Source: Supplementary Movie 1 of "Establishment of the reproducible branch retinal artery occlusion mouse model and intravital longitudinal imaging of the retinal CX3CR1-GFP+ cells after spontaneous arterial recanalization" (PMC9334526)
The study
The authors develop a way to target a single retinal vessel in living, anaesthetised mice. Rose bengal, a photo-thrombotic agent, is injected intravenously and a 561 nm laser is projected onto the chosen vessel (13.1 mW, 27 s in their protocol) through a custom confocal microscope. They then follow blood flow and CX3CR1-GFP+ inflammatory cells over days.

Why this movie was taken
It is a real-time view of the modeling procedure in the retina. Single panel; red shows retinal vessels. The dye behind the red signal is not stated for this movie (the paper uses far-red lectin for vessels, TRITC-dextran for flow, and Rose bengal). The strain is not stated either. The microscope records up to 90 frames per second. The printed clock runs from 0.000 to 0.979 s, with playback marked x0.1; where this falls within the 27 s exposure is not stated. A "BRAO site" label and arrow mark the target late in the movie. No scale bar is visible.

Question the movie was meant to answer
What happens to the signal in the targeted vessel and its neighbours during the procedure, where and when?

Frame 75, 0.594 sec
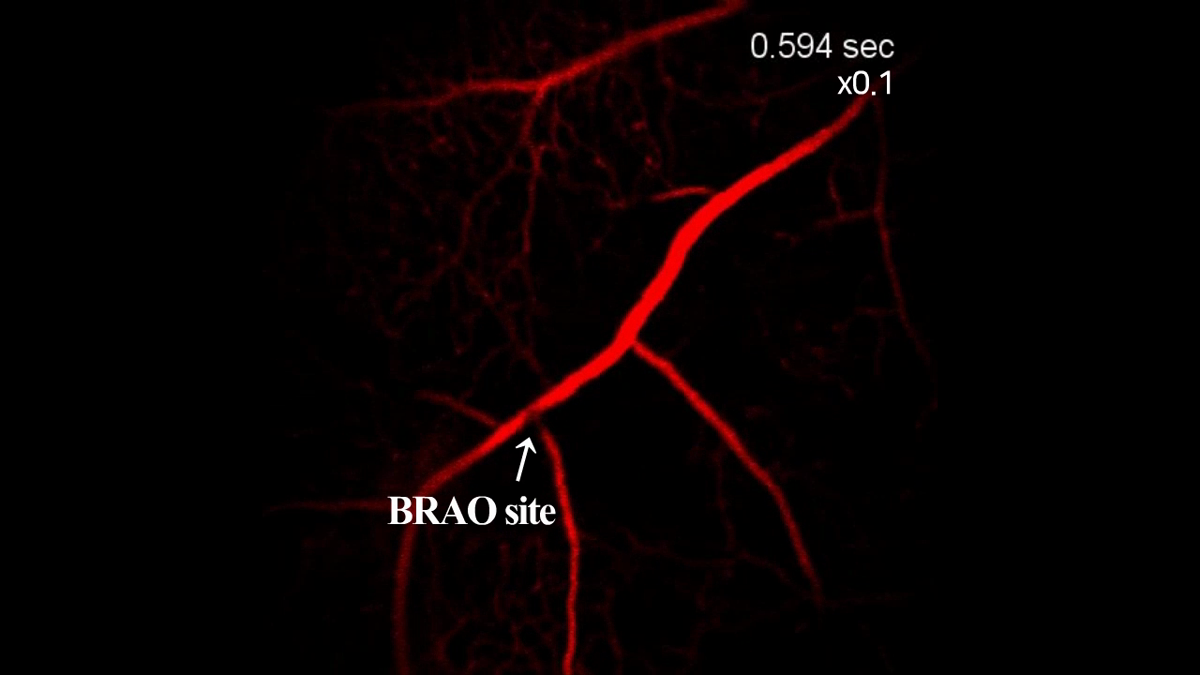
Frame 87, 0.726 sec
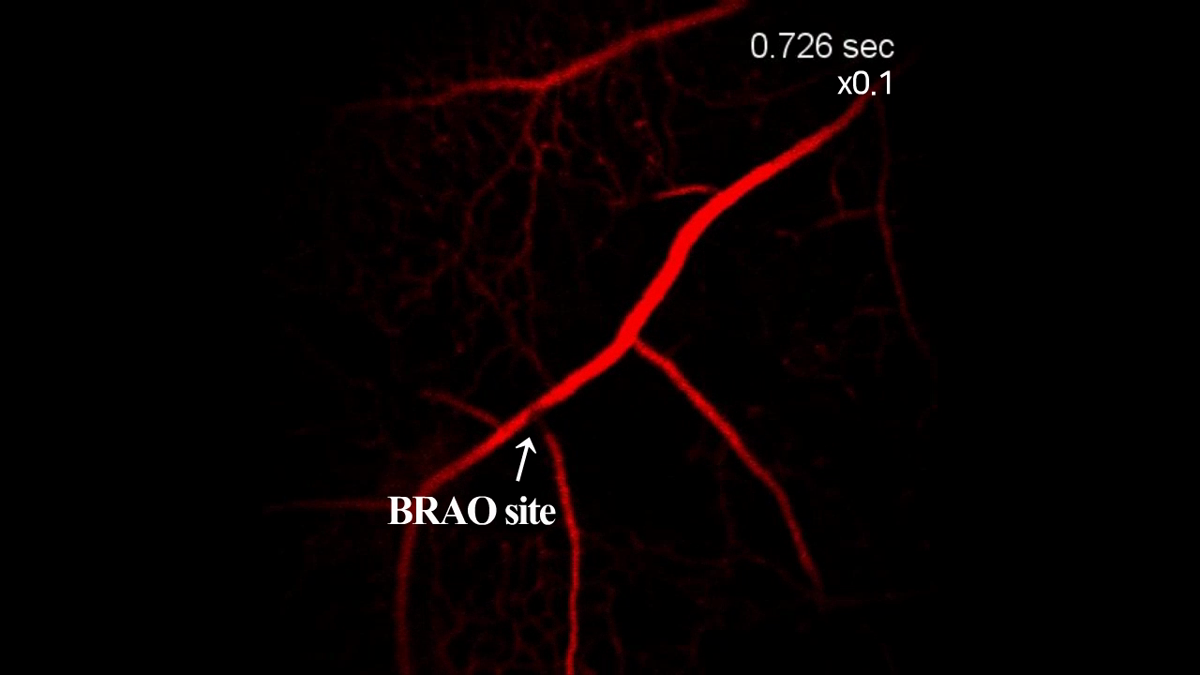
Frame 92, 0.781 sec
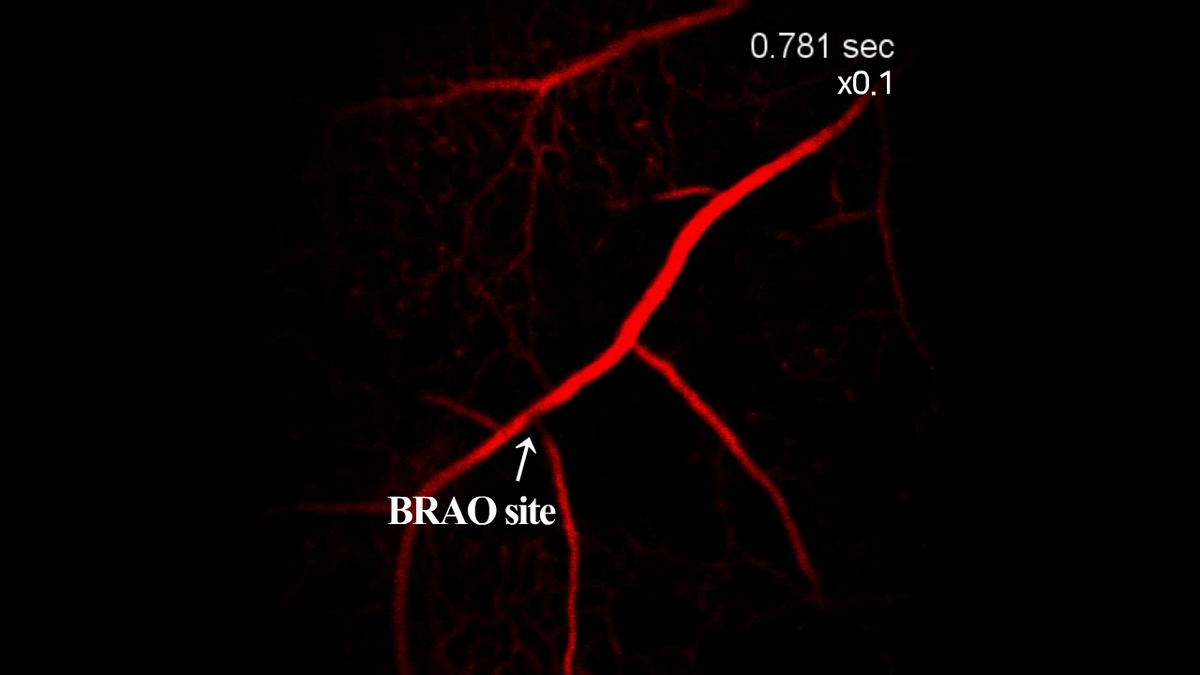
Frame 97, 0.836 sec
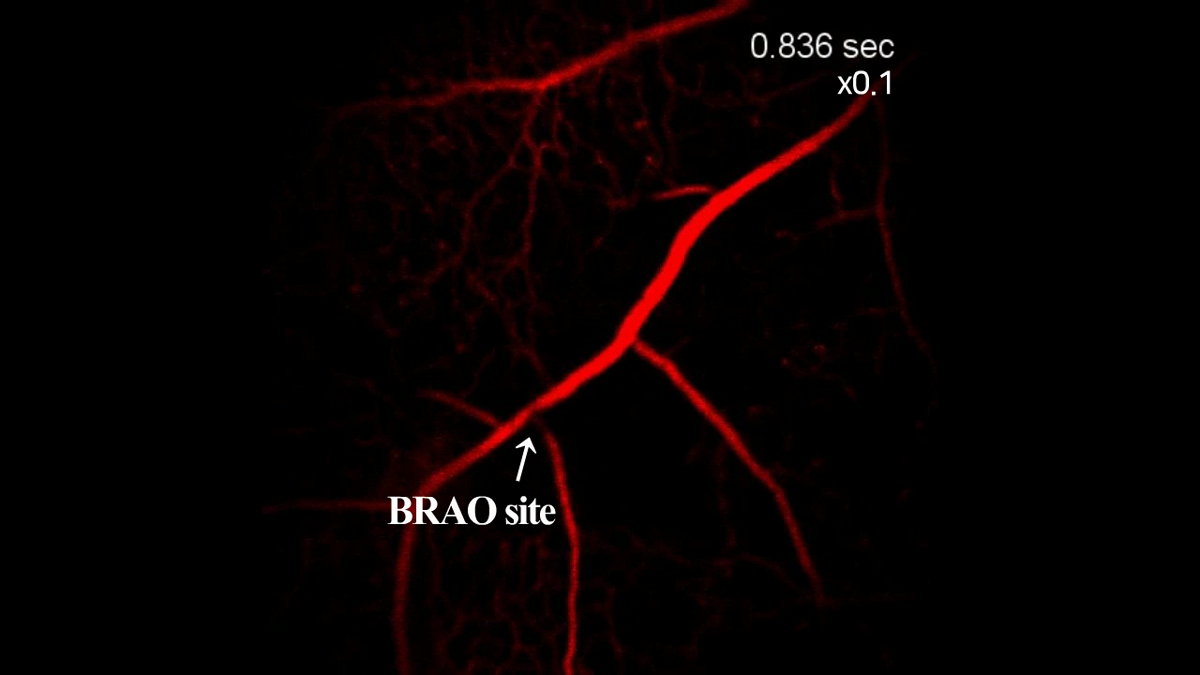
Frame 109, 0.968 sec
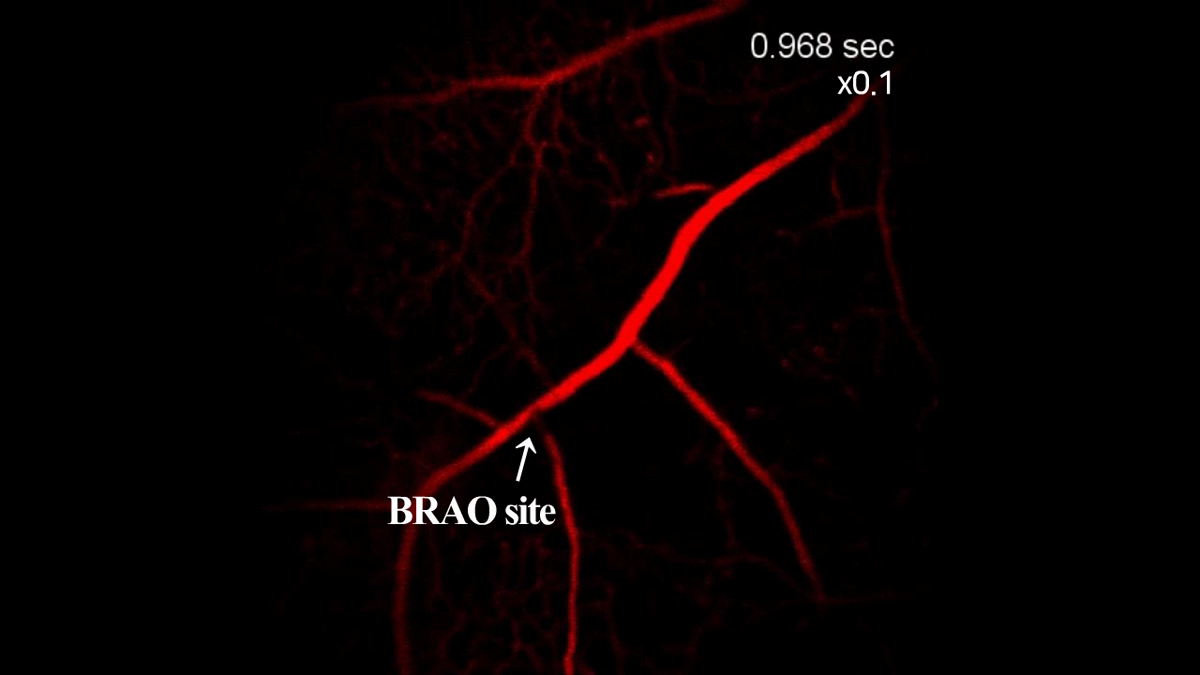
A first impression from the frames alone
Only the covered branch fades, and it does so slowly while the other outlet stays filled. Frames: after the body stops, the descending branch falls to about two thirds of its earlier signal along its visible length over about 0.4 s, while the upstream trunk, long side branch and distal trunk stay filled. Established knowledge: brisk arterial flow would replace dye in this short branch quickly. Inference: inflow is strongly reduced, and the remaining dye is lost by slow seepage of dye-poor plasma, bleaching of stagnant dye by the scan, or partial emptying. If bleaching is responsible, the decay rate could serve as a label-free stasis meter. It would need calibration, since full occlusion is not shown.

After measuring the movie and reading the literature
Dye fades in a freshly plugged retinal artery branch
In one recording, after a drifting clot lodged at the mouth of a small retinal artery, the dye beyond it faded by about a third within half a second while the other larger vessels measured did not, perhaps because the laser bleached blood that had stopped moving.

The tests that would settle the mechanism cannot be run on this movie: there is no change of laser power, no resolved red cell and no second event. What follows is one event in one eye.

A dark body, labelled a thrombus by the authors, enters the mouth of a descending arterial branch at frames 70-73. The branch then fades. With printed labels masked, it falls to 0.697 of its earlier signal, whereas the other 12 of 13 segments stay at 0.95-1.06, and no pre-lodging window in any segment leaves 0.96-1.03. Two of the 12 are near saturation, so 10 are informative. The reader's observation is confirmed, with two limits. The fade is fast at first and then slows. And selectivity does not extend to the finest vessels: capillary fields and a control twig dim by similar amounts late in the movie.

The cause is less certain. The fade is nearly uniform along the branch, and the width changes by only 5% at the start and then holds, which argues against progressive collapse seen from above. Unaffected neighbours argue against focus or whole-field bleaching. I first read the near-simultaneous onset as ruling out washout. A check with synthetic fronts narrows that: the measured delay, 3.0 frames per 240 px, excludes slow seepage at 20 px/frame or less, but suits a front at about 80 px/frame, for which the test gives 3.0 +/- 1.6; simultaneous onset gives 0.4 +/- 1.0. Fast passage of darker fluid therefore remains open at about 20%.

I still favour bleaching of nearly stagnant dye, at about 55%. The red signal is Rose bengal, and the laser used for the photochemistry is 561 nm. Flowing vessels would renew their dye and trapped dye would not; this is inference. Sharply reduced inflow, whatever removes the dye, I put at about 80%. The decay is not a single exponential, which simple bleaching does not predict. Fading is slightly stronger near the plug, which does not suit fresh dye leaking past it.

The source paper shows the endpoint: Fig 1E marks this branch 'Flow loss' after the recording. Its other figures and supplements, all opened, do not show the acute fade. The nearest paper opened, PMC8929553, already states that dyes in blood bleach quickly after complete Rose bengal occlusion and that this serves as the sign of occlusion. What is left as new is a sub-second retinal time course from one event. The suggested stasis meter would also not be label-free, since it needs an injected dye. Interest is low.

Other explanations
1. Fast passage of darker fluid past the plug (front about 40 px/frame or faster), about 20%. Not excluded: the onset test cannot separate it well from bleaching and the 3.0-frame delay suits 80 px/frame. Against: the trunk supplying it keeps its dye, though near saturation, and decline continues for 0.4 s.
2. Slow seepage of dye-poor plasma (20 px/frame or less), about 5%. Against: such a front would delay onset by 12 frames or more, and 3.0 was measured. A dark border at the mouth creeps only about 10 px.
3. Partial emptying or flattening, about 10% as main cause; may explain the fast first step. For: FWHM falls 5%. Against: width is then constant during the remaining fade. Flattening in depth untested.
4. Red-cell packing, about 7%. Untested; texture analysis uninformative.
5. Drift, focus or whole-field bleaching, about 3% as main cause. Against: 12 of 13 segments stay within 0.95-1.06. It does explain shared dimming at frames 105-110.
Residual inflow may coexist with bleaching: the apparent plateau supports it, while the slightly greater fading near the plug (+0.043 ratio per 100 px away, CI 0.018-0.099) and the much dimmer 'After recording' panel speak against.

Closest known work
PMC8929553 (passages opened): nearest. Two-photon Rose bengal photothrombosis in rodent brain; says dyes in the blood 'quickly became bleached' after complete occlusion, usable as the sign of occlusion (its Fig 1d, not viewed). Same: dye, light-induced block, fade as a sign of occlusion. Left as new: a single-photon retinal case with an 11 ms time course after a travelling embolus lodges; one event, mechanism untested.
PMC10581236 (passages opened): Rose bengal line scans in brain capillaries; stalls are defined by absent red cells, not by fading.
PMC9334526 (source, opened): flow loss in this branch.
PMC8708141 (search result only, not opened): photobleaching anemometry in microfluidics.

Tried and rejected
'No travelling front, so no washout': withdrawn in that form. Synthetic fronts show the test excludes only slow fronts (about 20 px/frame or less).
Red-cell texture: controls gave high values too.
Capillary territory and twig tests: controls dim as much.
Pulse loss: an early pre-lodging window lacks the correlation.
Apparent 40% brightening of the lower distal vessel came from the printed label and vanished after masking.
Distal trunk rise (1.058) left unclaimed; that vessel varies by 8% beforehand.

